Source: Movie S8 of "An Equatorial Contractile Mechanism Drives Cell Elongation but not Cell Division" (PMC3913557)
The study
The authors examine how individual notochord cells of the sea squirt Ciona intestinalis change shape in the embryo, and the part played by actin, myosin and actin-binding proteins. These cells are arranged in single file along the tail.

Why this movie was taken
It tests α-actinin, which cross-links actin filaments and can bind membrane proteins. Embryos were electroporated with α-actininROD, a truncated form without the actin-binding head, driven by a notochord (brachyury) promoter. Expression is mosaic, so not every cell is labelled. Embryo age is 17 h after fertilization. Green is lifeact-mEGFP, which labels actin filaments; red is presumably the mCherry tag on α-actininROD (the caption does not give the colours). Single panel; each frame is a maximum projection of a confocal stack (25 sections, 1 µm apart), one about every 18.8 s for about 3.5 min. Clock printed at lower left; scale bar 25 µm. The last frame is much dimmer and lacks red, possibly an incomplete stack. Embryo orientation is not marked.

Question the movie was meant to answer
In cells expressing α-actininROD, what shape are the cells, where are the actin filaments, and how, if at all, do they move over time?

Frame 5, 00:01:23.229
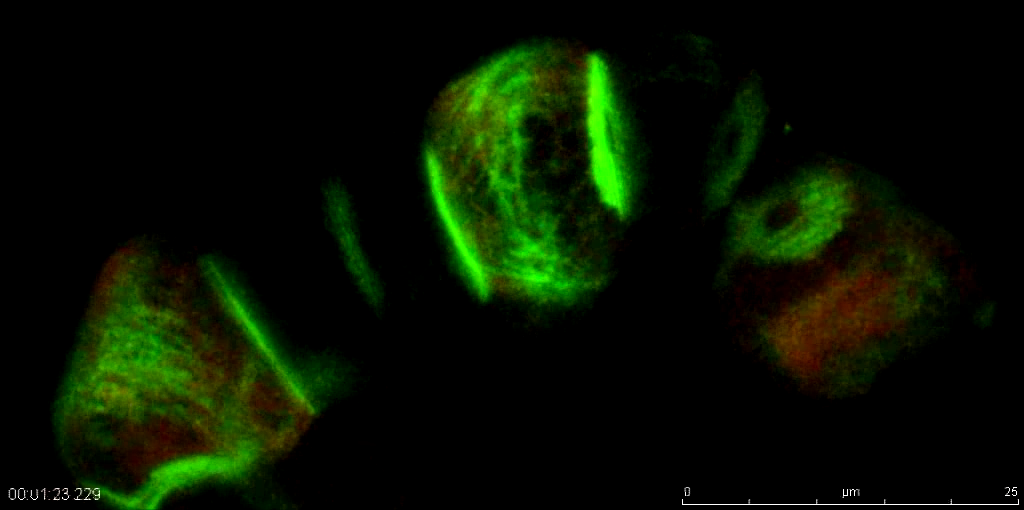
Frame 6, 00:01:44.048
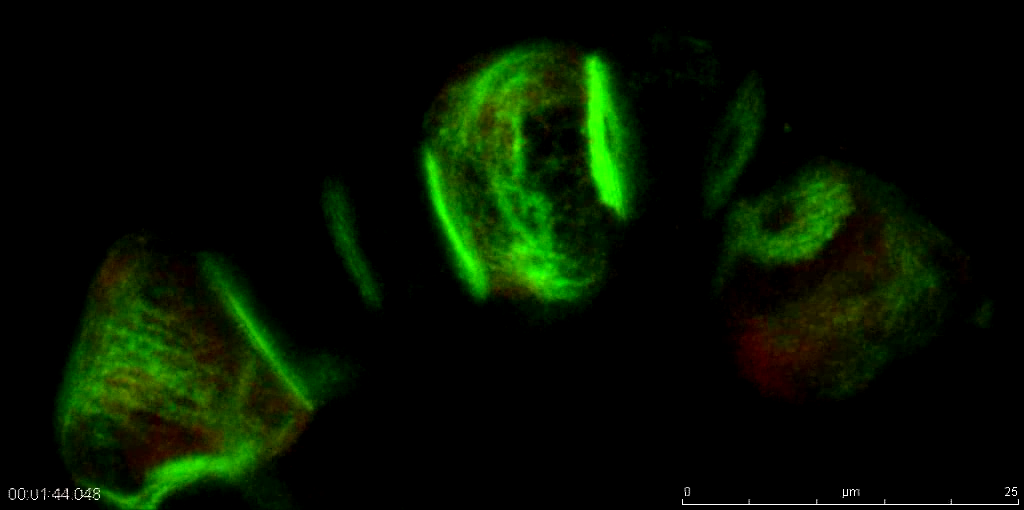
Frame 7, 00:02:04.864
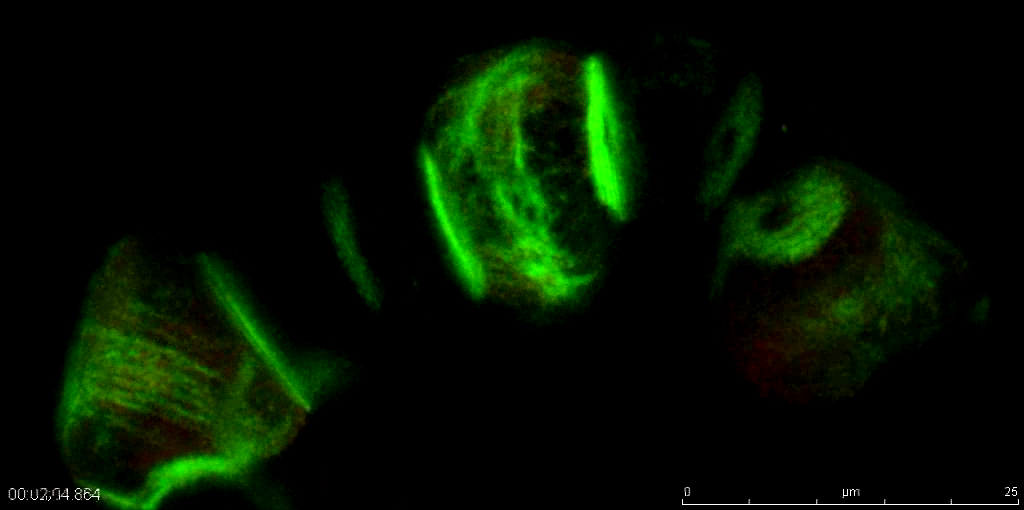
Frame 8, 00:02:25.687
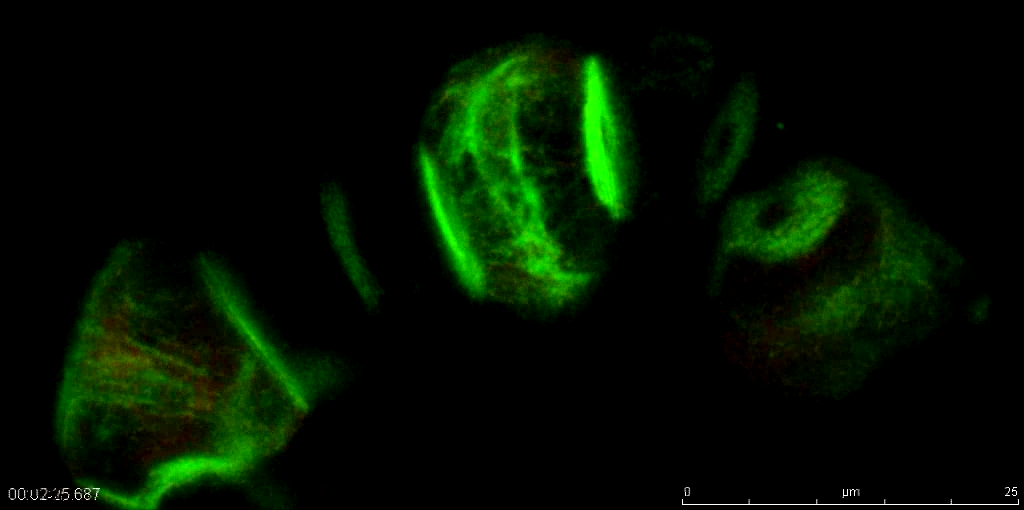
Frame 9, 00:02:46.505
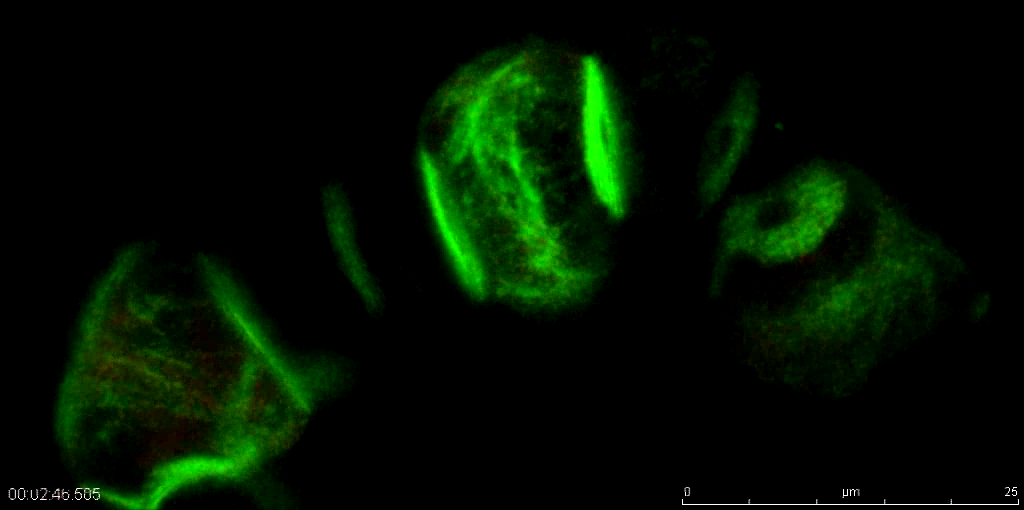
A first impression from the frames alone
Regularly spaced parallel actin bundles assemble and disappear within about two minutes. Seen: a patchy meshwork resolves into arcs by 1:23, then into several separate, nearly parallel strands by 2:04. Their spacing is roughly 1 µm by eye, and they converge toward the narrow side. They thin at 2:25 and break into patches by 3:07. Known: α-actinin is a filament cross-linker, so ROD would be expected to weaken bundling. Inference: cells with strong ROD still make ordered bundles but may fail to keep them, so the defect could lie in persistence, not assembly. The array follows passage of the weak zone and could be a repair stage. Lifeact bleaching or focal change may exaggerate the loss.

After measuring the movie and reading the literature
Actin stripes align briefly in a misshapen cell
In one wedge-shaped sea squirt notochord cell, surface actin lined up into parallel stripes for about a minute and then broke up; the stripes are already shown in the paper's own figure, and one cell cannot tell whether the mutant protein made them short-lived.

The test that would decide this, z-resolved bundle lifetimes in matched cells with and without ROD, cannot be run: only projections exist, and no control movie shows a full rise and fall.

Notochord cells of the Ciona tail are girdled by actin bundles whose squeeze lengthens the cell. The first reader proposed that a wedge-shaped cell carrying truncated alpha-actinin (ROD) builds bundles but cannot keep them.

Seen, in 1 of 3 ROD cells and one episode: alignment of surface actin rises from 0.19 to 0.56 at 2:05 and returns to 0.21 by 3:07. The other two ROD cells stay at or below 0.23. The strands run within about 5 degrees of the bisector of the two end plates, the direction of normal circumferential bundles. Regular spacing is not supported: mean 1.2 um with 37% variation, no more regular than filtered noise.

Is the short life special to ROD? Both controls that resolve filaments, one cell each in S3 and S4, lose alignment over 3-6 minutes, S4 while bleaching. Neither shows assembly. Against an ordinary explanation, S3 never falls below 0.28, its upper half stays above 0.5 for the first minute, and its pattern persists longer than the wedge's (0.75 against 0.55 at 20 s). In the other direction, the ROD-positive mid cell has the longest pattern memory, 0.78. Sampling, depth and noise differ, and S1, S6 and S7 are uninformative. The data cannot tell.

Some of the loss may be optical. Bleaching alone is not enough, since the mid cell stays nearly steady. But one wedge plate widens, shifts 0.5 um and turns, and the outline shrinks 8%, as a small tilt or focal change would give. The red signal argues weakly against this.

The array itself is in the source paper: Fig 6B is a still of this field with the stripes visible, and the text says circumferential bundles move over the whole basal surface in this movie. Fig S9 could not be opened. The follow-up, PMC4612727, reports the same class of bundles with 90 s actin turnover in controls; actin exchange at that rate makes remodelling in a minute or two plausible, without measuring bundle lifetime.

Verdict: a real stripe episode, mostly already shown. Ordinary remodelling is the likeliest reading, at 58%. What is new is the timing of one event in one cell; its cause, and any role for ROD, are untested.

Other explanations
1. The face moves partly out of the imaged depth or tilts, producing the apparent loss (about 20%; may also contribute to the others). For: plate widening, shift and rotation, 8% silhouette loss, edge becoming distinct. Against: red/mid ratio does not fall with green, some green returns in frame 10. It does not readily explain the gradual alignment in frames 4-7. Needs single sections.
2. ROD shortens bundle persistence (about 14%). For: wedge decorrelates faster than S3 and loses alignment further. Against: ROD-positive mid cell has the longest pattern correlation; 1 cell, 1 episode; no matched control.
3. Bleaching or display artefact as sole cause (about 4%). Against: green stable in the mid cell; coherence is locally normalised.
4. Repair stage after passage of a weak zone (about 4%). Not tested: the weak zone was not measured. Band centroid stays within 0.7 um, which neither supports nor refutes repair.

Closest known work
Nearest: PMC3913557 (source, opened): same array in Fig 6B, same class of bundles and turnover in controls. What is left as new is only the timing of one align-and-disperse episode in one cell. PMC4612727 (opened passages): Ciona notochord rings are circumferential bundles with bidirectional flow and 90 s control turnover; patches fuse into a ring; rings can disappear and re-form under blebbistatin. Differs: no ROD bundle-lifetime measurement in the passages read. PMC7546906 (opened passages): plastin and myosin align bundles in C. elegans cytokinesis; other cross-linker, other system. PMC5673306 (abstract only): human-cell equatorial network reorients gradually, dependent on myosin II. PMC4759631 (abstract only): basal actomyosin oscillations in fly follicle cells.

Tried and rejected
Regular spacing: no different from filtered noise. Steady sideways movement of this array: band centroid 0.37-1.07 um, no steady drift, so this cell does not add clear support to A-P movement over this interval. S1 as a persistence control: interior coherence is only 0.03-0.15 once plates are excluded (plate detection failed in some frames), and the earlier rise to 0.68 in cell 1 came from a fixed box on a drifting cell; its low 20 s correlation (0.40) is therefore noise-limited and is no longer used. S7: coherence fluctuates 0.01-0.32 in fixed boxes on drifting cells with 2 um z-steps; uninformative. ROD on strands: red 31.9 vs 20.0 between strands in frame 7, but thickness, bleed-through and binding are not separated. Frame 11 z-order test contaminated by clock and scale bar.

